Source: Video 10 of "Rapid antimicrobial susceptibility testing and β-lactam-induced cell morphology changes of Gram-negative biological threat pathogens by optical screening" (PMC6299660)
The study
The authors use an automated time-lapse imaging instrument (oCelloScope) to follow Gram-negative pathogens (Yersinia pestis, Burkholderia pseudomallei and B. mallei) in broth with and without antibiotics, and compare the readout with conventional broth microdilution.

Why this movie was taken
It is one of three videos of the same strain at increasing drug concentrations; this is the middle one. Wild-type B. pseudomallei ATCC 23343 is incubated at 35 °C in Mueller Hinton broth with 16/8 µg/ml amoxicillin-clavulanic acid (a β-lactam plus a β-lactamase inhibitor), twice the CLSI susceptibility breakpoint. Right: unstained grey-scale image of one well of a 96-well plate. Left: the instrument's plot for that well (label E3_SESANormalized) against elapsed time (hh:mm). SESA finds objects by contrast against the background and sums their surface area; the value is normalized. The plot runs from 0 to about 12 h; points appear about 10 min apart, although the methods state 20 min. No scale bar.

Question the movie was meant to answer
What happens over time to the amount and shape of the bacteria at this drug concentration?

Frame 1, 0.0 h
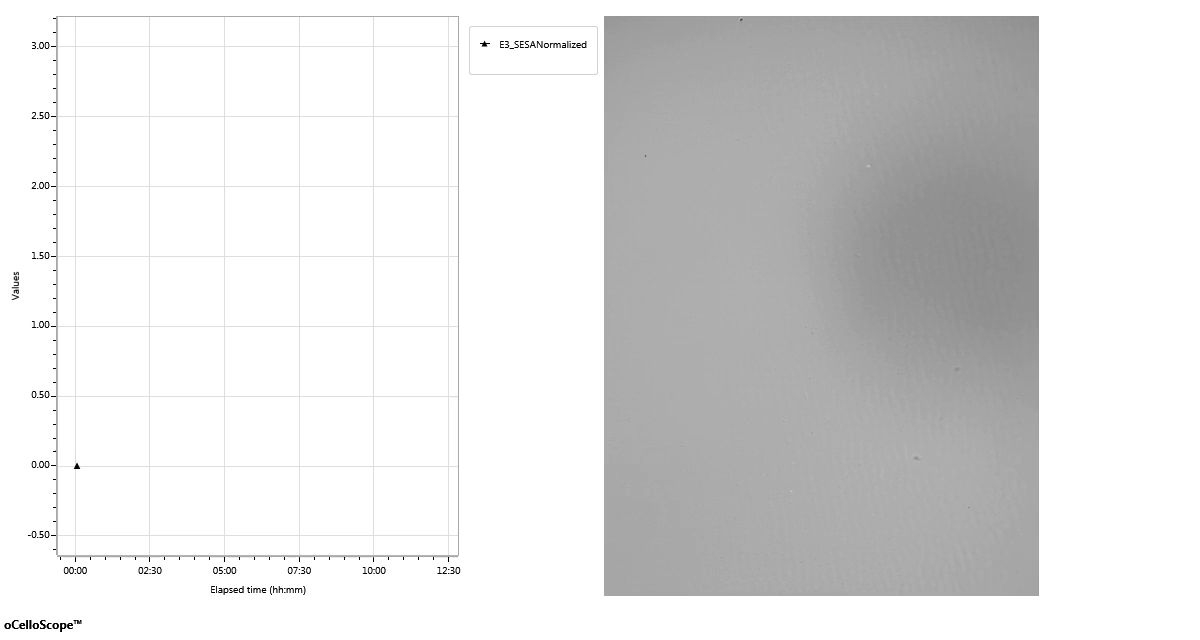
Burkholderia pseudomallei, a Gram-negative rod, has just been placed in warm broth with amoxicillin-clavulanate at twice the susceptibility breakpoint. A growing rod keeps inserting new peptidoglycan into its side wall, then builds a septum and divides. Penicillin-binding proteins (PBPs) cross-link that wall, and amoxicillin acylates them. From other work, this species makes PenA, a class A β-lactamase that destroys amoxicillin in the periplasm; clavulanate inactivates PenA, while the outer membrane and efflux can limit drug entry. The outcome depends on how much active drug reaches which PBPs. If septal PBP3 is hit most, rods elongate into filaments without dividing; if the elongation or main cross-linking enzymes are also blocked, cells round up, bulge or lyse. The experiment asks which happens, and whether biomass still accumulates, since filaments add surface area without adding cells.

At this moment the population is too sparse to show any response. The well holds only a few scattered specks, which could be single bacteria or debris, with no resolvable filaments, clusters or lawn, and the first normalized SESA point sits at 0, the baseline. The broad dark shading is probably uneven illumination, not growth. The drug may already be binding its targets, but no effect is visible yet.

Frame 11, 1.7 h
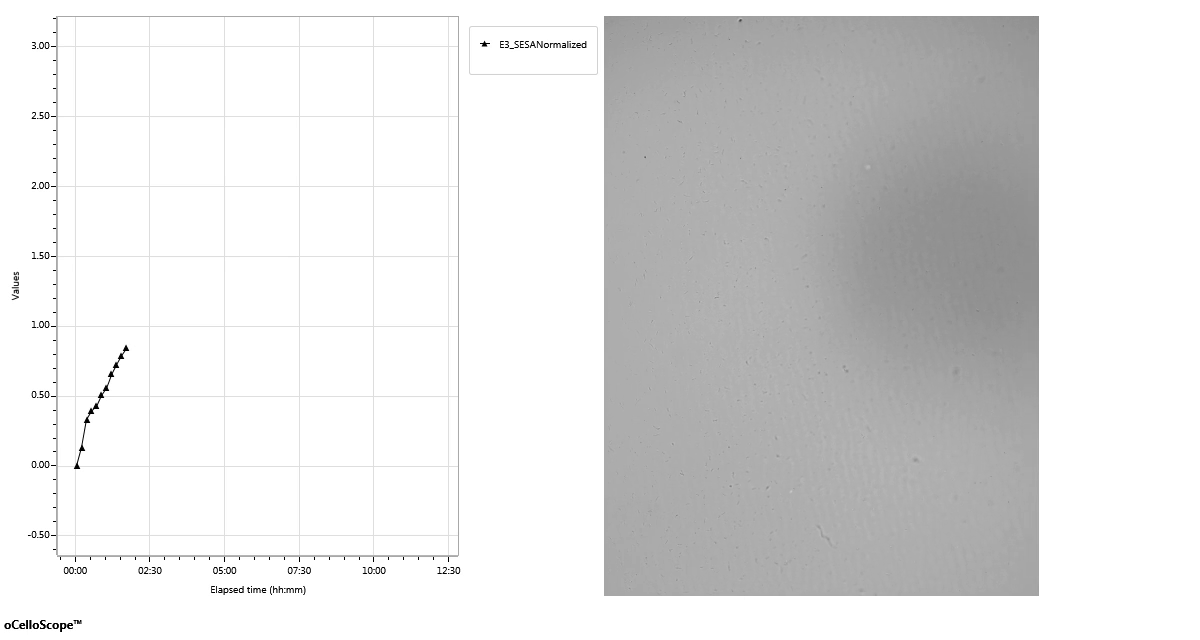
The drug has not stopped bacterial material from accumulating in view, but the rise has two phases that probably differ in cause. Normalized SESA climbs from 0 to about 0.33 within the first 20 minutes, which is probably too abrupt for cells just placed in fresh broth to grow; rods settling into the focal plane would explain it better. It then rises more slowly and steadily to about 0.85, as more fine specks appear across the well. That slower phase fits surviving cells adding envelope and cytoplasm, although continued settling could still contribute.

Amoxicillin does not directly block metabolism or protein synthesis, so cells can enlarge while their PBPs are being acylated, until division fails or the wall gives way. A few small irregular or curved objects could be lengthening cells, or just clumps or debris. Without resolved cell outlines, the increasing area cannot distinguish ordinary division from early filamentation, and no lysis is evident.

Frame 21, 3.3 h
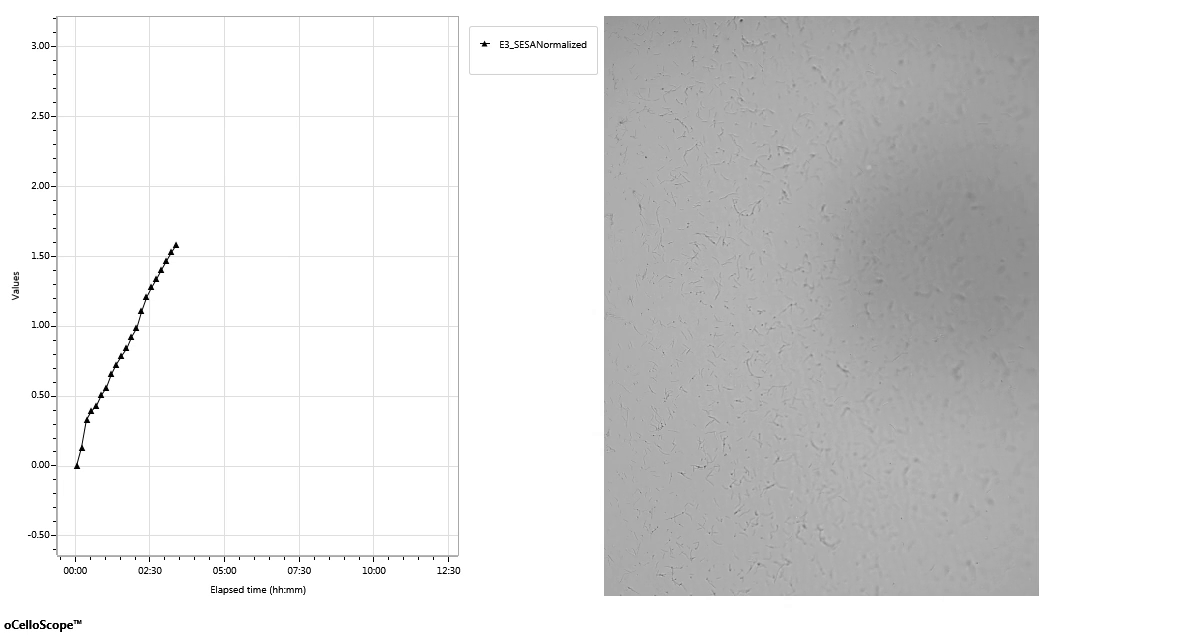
The surviving bacteria are still making cell material, and many are now filaments. Fine specks have given way to dark, often curved threads throughout the well, and the longest tenth of objects is about twice as long as at 1.7 h. The drug-free well of the same study shows mostly compact clumps at this age, so elongation is a drug response.

Probably amoxicillin, protected by clavulanate, blocks septal PBP3 while side-wall synthesis still lengthens the rod. Septa are not resolved, and division may not have stopped in every cell: the number of detectable objects rises nearly fivefold, much as without drug, so settling, small cells growing into view or some division must contribute as well.

Normalized SESA climbs from about 0.85 to 1.58, steepening briefly around 2.0–2.4 h. The plotted value behaves like the logarithm of the dark area in the well, so this near-straight line means the area doubles about every 40 minutes, as in the drug-free well; area alone would not reveal the drug. A few compact dark bodies have appeared, some touching a thread, which could be the first bulges; no lysis can be made out.

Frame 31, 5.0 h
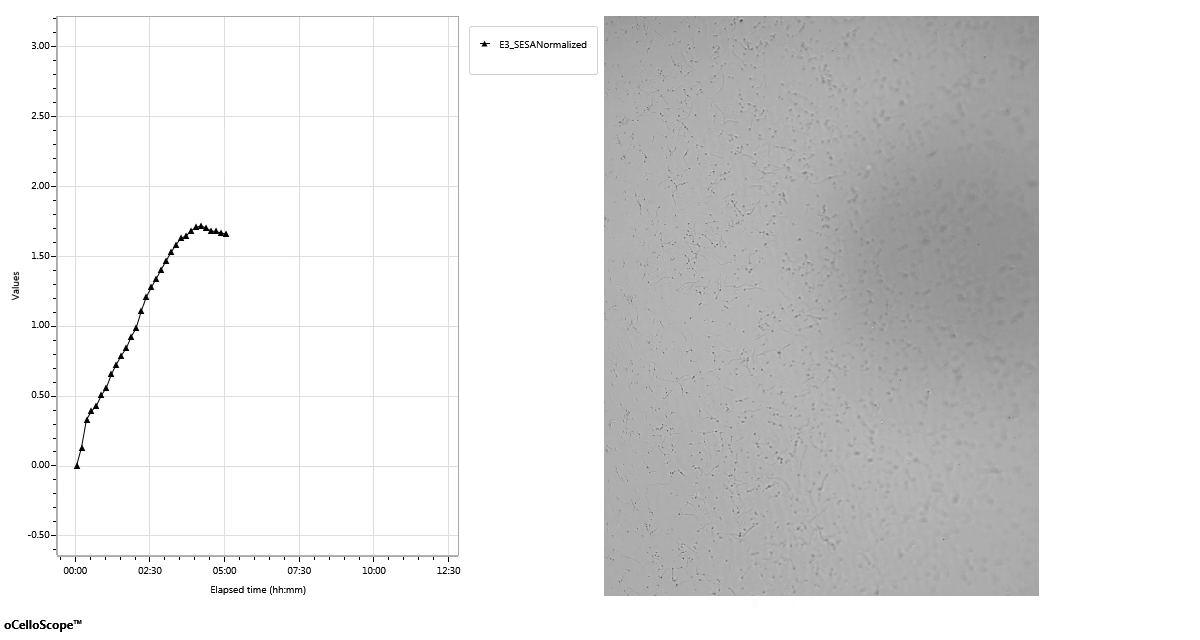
The filaments are losing their uniform rod shape: compact dark bodies form along them and at their tips, while the threads themselves grow paler. The first bodies multiply from about 3.5 h, before net gain ends; where the well is sharpest their number rises about fivefold between 3.3 and 4.5 h. More than a third touch a thread, several times the chance level, and about half arise where a thread already lay, so many are probably bulges rather than whole filaments rounding up or dividing into short cells.

Normalized SESA slows after about 3.5 h, peaks near 1.72 at about 4.2 h and slips to 1.66 by 5.0 h, a loss of about 13% of the dark area. Probably PBP inhibition now also reaches side-wall synthesis, so wall cutting outpaces cross-linking and turgor pushes cytoplasm out through weak points. In other strains, rising amoxicillin-clavulanate shifted filaments to spheroplasts and lysis, possibly through PBP2 and PBP1 (PMC7364477).

Threads have not disappeared by 5.0 h: over half of their peak length is still detectable. Bodies lying free could be detached spheroplasts or short cells that rounded directly; the membrane and wall of each body are not resolved.

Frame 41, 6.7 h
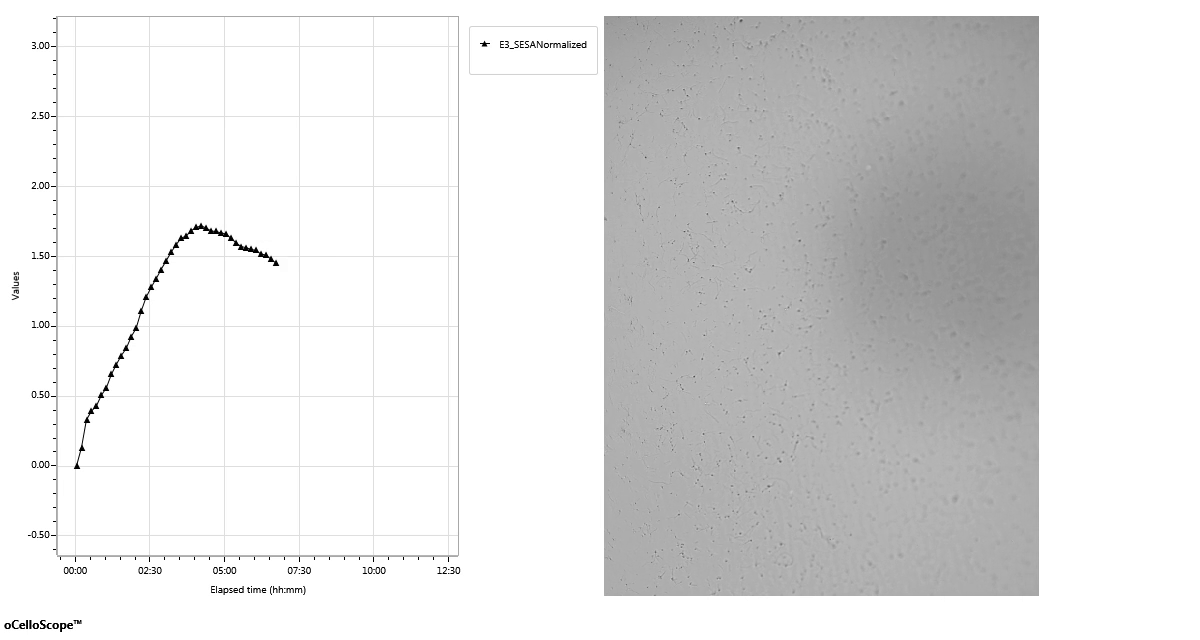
The bacteria are now losing detectable material faster than survivors replace it, which strengthens the case for wall failure over a pause in growth. Normalized SESA falls from 1.66 to about 1.45, dipping between 5.0 and 5.6 h, almost levelling until about 6 h, then declining again. Because the plotted value is logarithmic, this drop means that nearly 40% of the dark area present at 5.0 h is lost.

Both forms are fading. The compact bodies fall by about a third in number, and many vanish within a single 10-minute step while their neighbours stay, as expected if bulges or spheroplasts burst one at a time; drifting away could look the same. The threads lose about half of their detectable length, but pale, curved outlines remain, some still joined to a dark body.

Probably wall damage accumulates at a different rate in each cell, giving a slow slope instead of a collapse. A burst cell leaks cytoplasm and leaves a pale envelope, so a ghost can drop out of the count while still present. Dark debris keeps its contrast, so loss of focus does not explain the decline. Remaining area could be intact spheroplasts, debris or survivors, and viability cannot be read from it.

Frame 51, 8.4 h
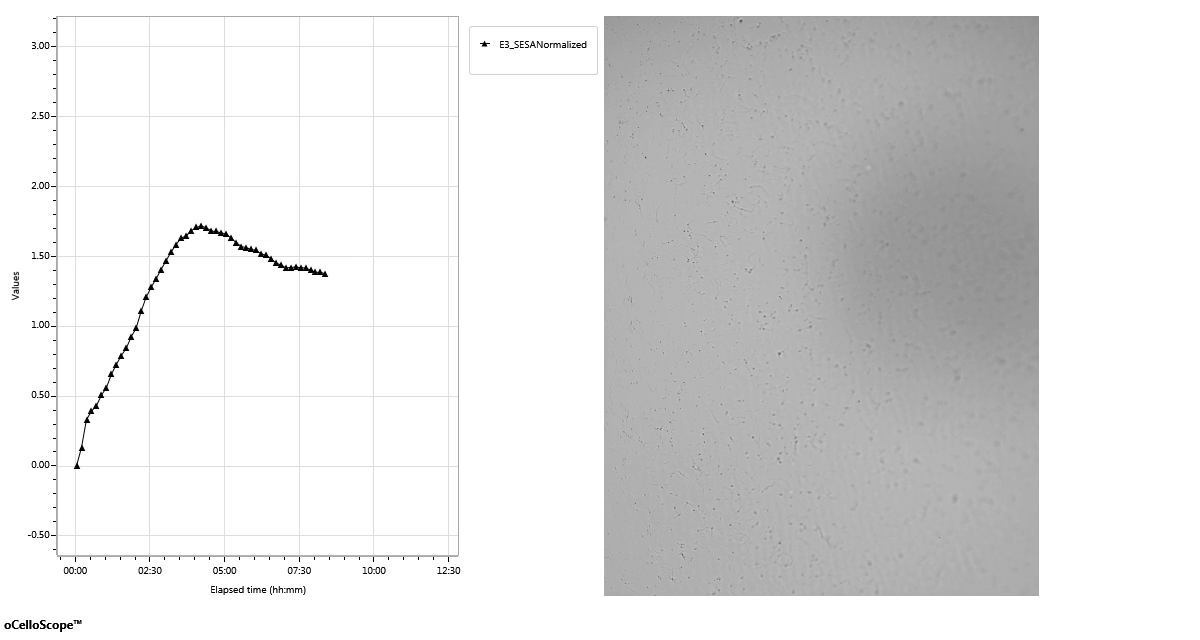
The population's loss of detectable material is slowing, as if most of the cells prone to wall failure have already failed. Normalized SESA falls from 1.45 to about 1.42 by 7.0 h, holds almost flat until about 7.7 h, then slips to about 1.37. The well keeps its scattered small dark bodies, slightly sparser, with no new threads, clusters or lawn.

β-lactams kill best when a cell is actively building wall, because blocked cross-linking then meets continuing wall cutting. Slow or non-growing cells would therefore probably outlast the filaments, alongside spheroplasts and inert remnants that still give contrast. The near-level stretch could also hide a balance between slow lysis and a little growth, but the later decline gives no sign of growth winning. In other work clavulanate is unstable in warm broth, so surviving cells' PenA could eventually regain activity; any such recovery should appear as rising area, which has not happened here.

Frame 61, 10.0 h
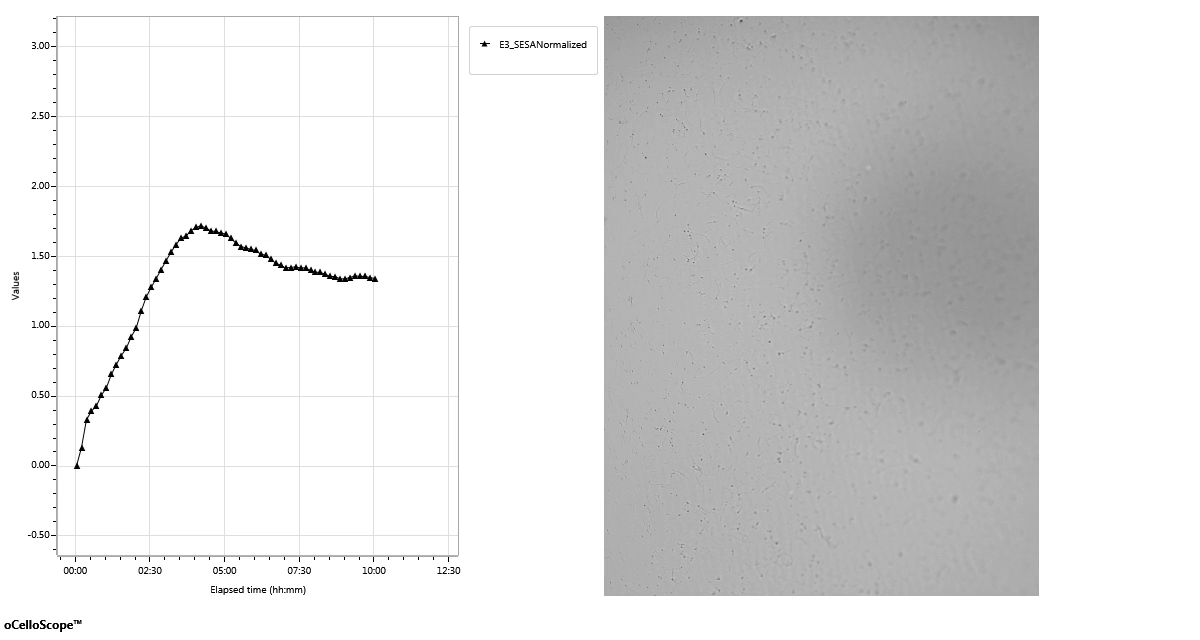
The population has reached a near-standstill, with neither lysis nor regrowth changing its detectable material much. Normalized SESA eases from 1.37 to about 1.34 by 9 h, then stays within about 0.02 of that level. The brief rise near 9.5 h reverses by 10 h, so it is not evidence of recovery. About seven in ten of the small bodies seen at 8.4 h are still in place, among pale thread outlines, with no new threads, clusters or lawn.

Most wall-failure-prone cells have probably already lysed, leaving spheroplasts, collapsed envelopes and perhaps dormant rods that build too little wall for the drug to kill them. On this logarithmic scale, only about two-fifths of the peak dark area remains, and even that is not the surviving fraction, because dead remnants with enough contrast still count. A slow balance between growth and lysis is also possible. If PenA had escaped clavulanate in enough living cells, their regrowth should give a sustained rise, which is still absent. Only subculture onto drug-free medium could show whether any are viable.

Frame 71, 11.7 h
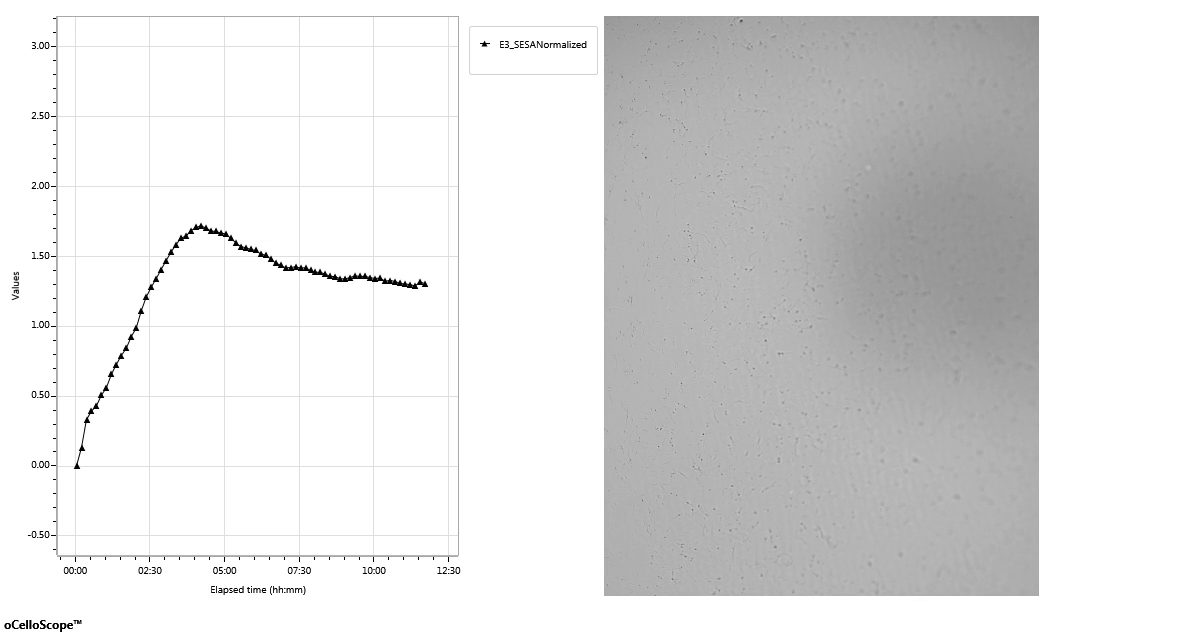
The bacterial population is still slowly losing detectable material rather than having reached a true plateau, and it shows no sign of escaping the drug. Normalized SESA slips from 1.34 to about 1.29 by 11.4 h, roughly a third of the rate seen between 5.0 and 6.7 h; the final uptick of about 0.03, to 1.31, is a single step that does not continue.

About three-quarters of the dark bodies present at 10.0 h are still in place, without enlarging or multiplying, so this looks more like settled remnants fading, with a few late losses, than a fresh wave of lysis. Probably damaged envelopes keep leaking cytoplasm and losing contrast, although a slight focus change could do the same. Pale thread outlines still lie among the dots and barely move, as expected of emptied filaments.

So at twice the breakpoint, cells elongated and added area for about 4 h, bulged, then lost net area without regrowth. The plotted value is three-quarters of its peak, but because it is logarithmic the dark area itself is down to less than two-fifths, and much of that may be dead.

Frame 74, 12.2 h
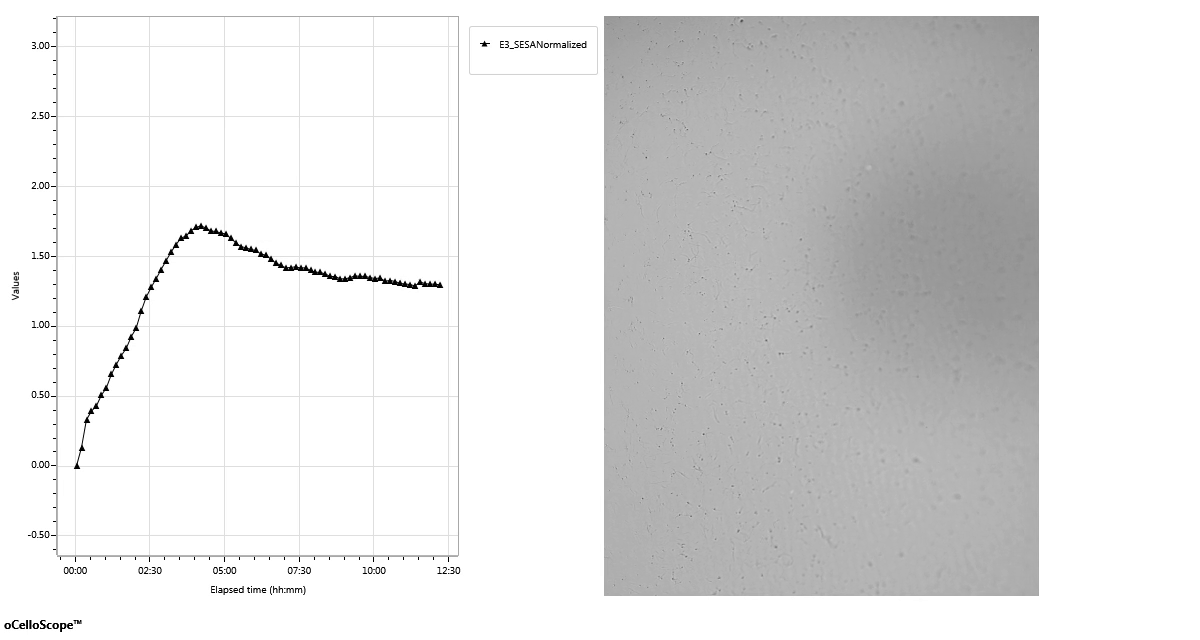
The bacterial population did not visibly change over this last half hour: normalized SESA stays at about 1.30, and nearly nine in ten of the dark bodies remain in place without lengthening or multiplying. Neither regrowth nor further lysis is detectable, although half an hour is too short to tell a true plateau from the slow decline seen before.

Pale, curved threads persist among the dark dots, and some dots still lie on or beside them. These filaments have kept their outline while losing contrast, as expected if cytoplasm leaked out through the bulges and left a wall sac. The remaining dots could be bulges that never burst, condensed cell contents or detached spheroplasts, which this resolution cannot distinguish.

Intact but dormant filaments remain possible. By 12 h the drug has therefore stopped net accumulation without clearing the remains, so the persistent area shows neither resistance nor survival.

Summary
*B. pseudomallei* builds wall to elongate and divide; amoxicillin blocks the PBPs that cross-link it, while clavulanate shields the drug from PenA. At 0 h few bacteria were detectable. Normalized SESA jumped to about 0.33 within 20 minutes, as in the drug-free well, so this was probably mostly settling. It then climbed to 1.58 by 3.3 h as specks gave way to curved threads. The plotted value behaves like the logarithm of dark area, so area doubled about every 40 minutes, as without drug. Cells therefore probably kept growing while septal PBP3 was blocked, although newly settled or dividing cells also added objects.

From about 3.5 h compact dark bodies formed along and at the ends of the threads, multiplying until about 4.5 h. Detectable material peaked near 1.72 at about 4.2 h, then fell to 1.66 by 5.0 h, 1.45 by 6.7 h, 1.34 by 10.0 h and 1.30 by 12.2 h, without sustained regrowth. That final value is under two-fifths of the peak dark area. Probably wall cutting outran cross-linking, so filaments bulged and leaked; many bodies vanished within 10 minutes while pale thread outlines remained. The rupture of a cell was not itself resolved.

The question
At twice the breakpoint, detectable bacterial material rose for about 4 h, then fell to under two-fifths of its peak and nearly levelled off. Shape changed from sparse specks (0.0 h) to curved threads (3.3 h), then threads carrying compact bodies (4.2–5.0 h), then fewer bodies among pale thread outlines (6.7 h onward).

The movie answers the amount clearly as a trend. Elongation and the appearance of bodies on threads are well supported; septa, membranes and rupture are not resolved, and cell number and viability are not shown. The companion wells place this dose between two responses: at 8/4 µg/ml filaments grow longer, SESA peaks near 1.93 at about 5 h and threads persist with few bodies; at 32/16 µg/ml compact bodies appear almost without threads and SESA stays near 1.16 from about 3.5 h. Another strain gave the same order, mixed filaments and spheroplasts at 16/8 and only spheroplasts at 32/16 (PMC7364477).

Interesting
1. The bacteria accumulated material for about 4 h at nearly the drug-free rate, although bodies were forming from about 3.5 h. This delay could be the time filaments need to exhaust their wall reserves, or the time active drug needs to reach further PBPs. The delay is clear; its cause is not. High-magnification imaging with a fluorescent D-amino acid and a PBP-binding probe could separate them.

2. Dark bodies formed on threads that then paled. Bulging through a weakened wall fits best, but condensed contents are possible. I am fairly sure of the sequence, less of the structure. Tracking single cells with membrane and DNA dyes plus propidium iodide would test this; osmotic support should preserve bulges and spheroplasts.

3. The late signal declined very slowly without regrowth, and most late bodies stayed in place. Inert remnants are likely, but dormant survivors are possible. Confidence is low, because SESA cannot report viability. Timed colony counts after drug removal, with clavulanate and PenA activity assays, would show whether survivors persist and whether inhibition lasts.

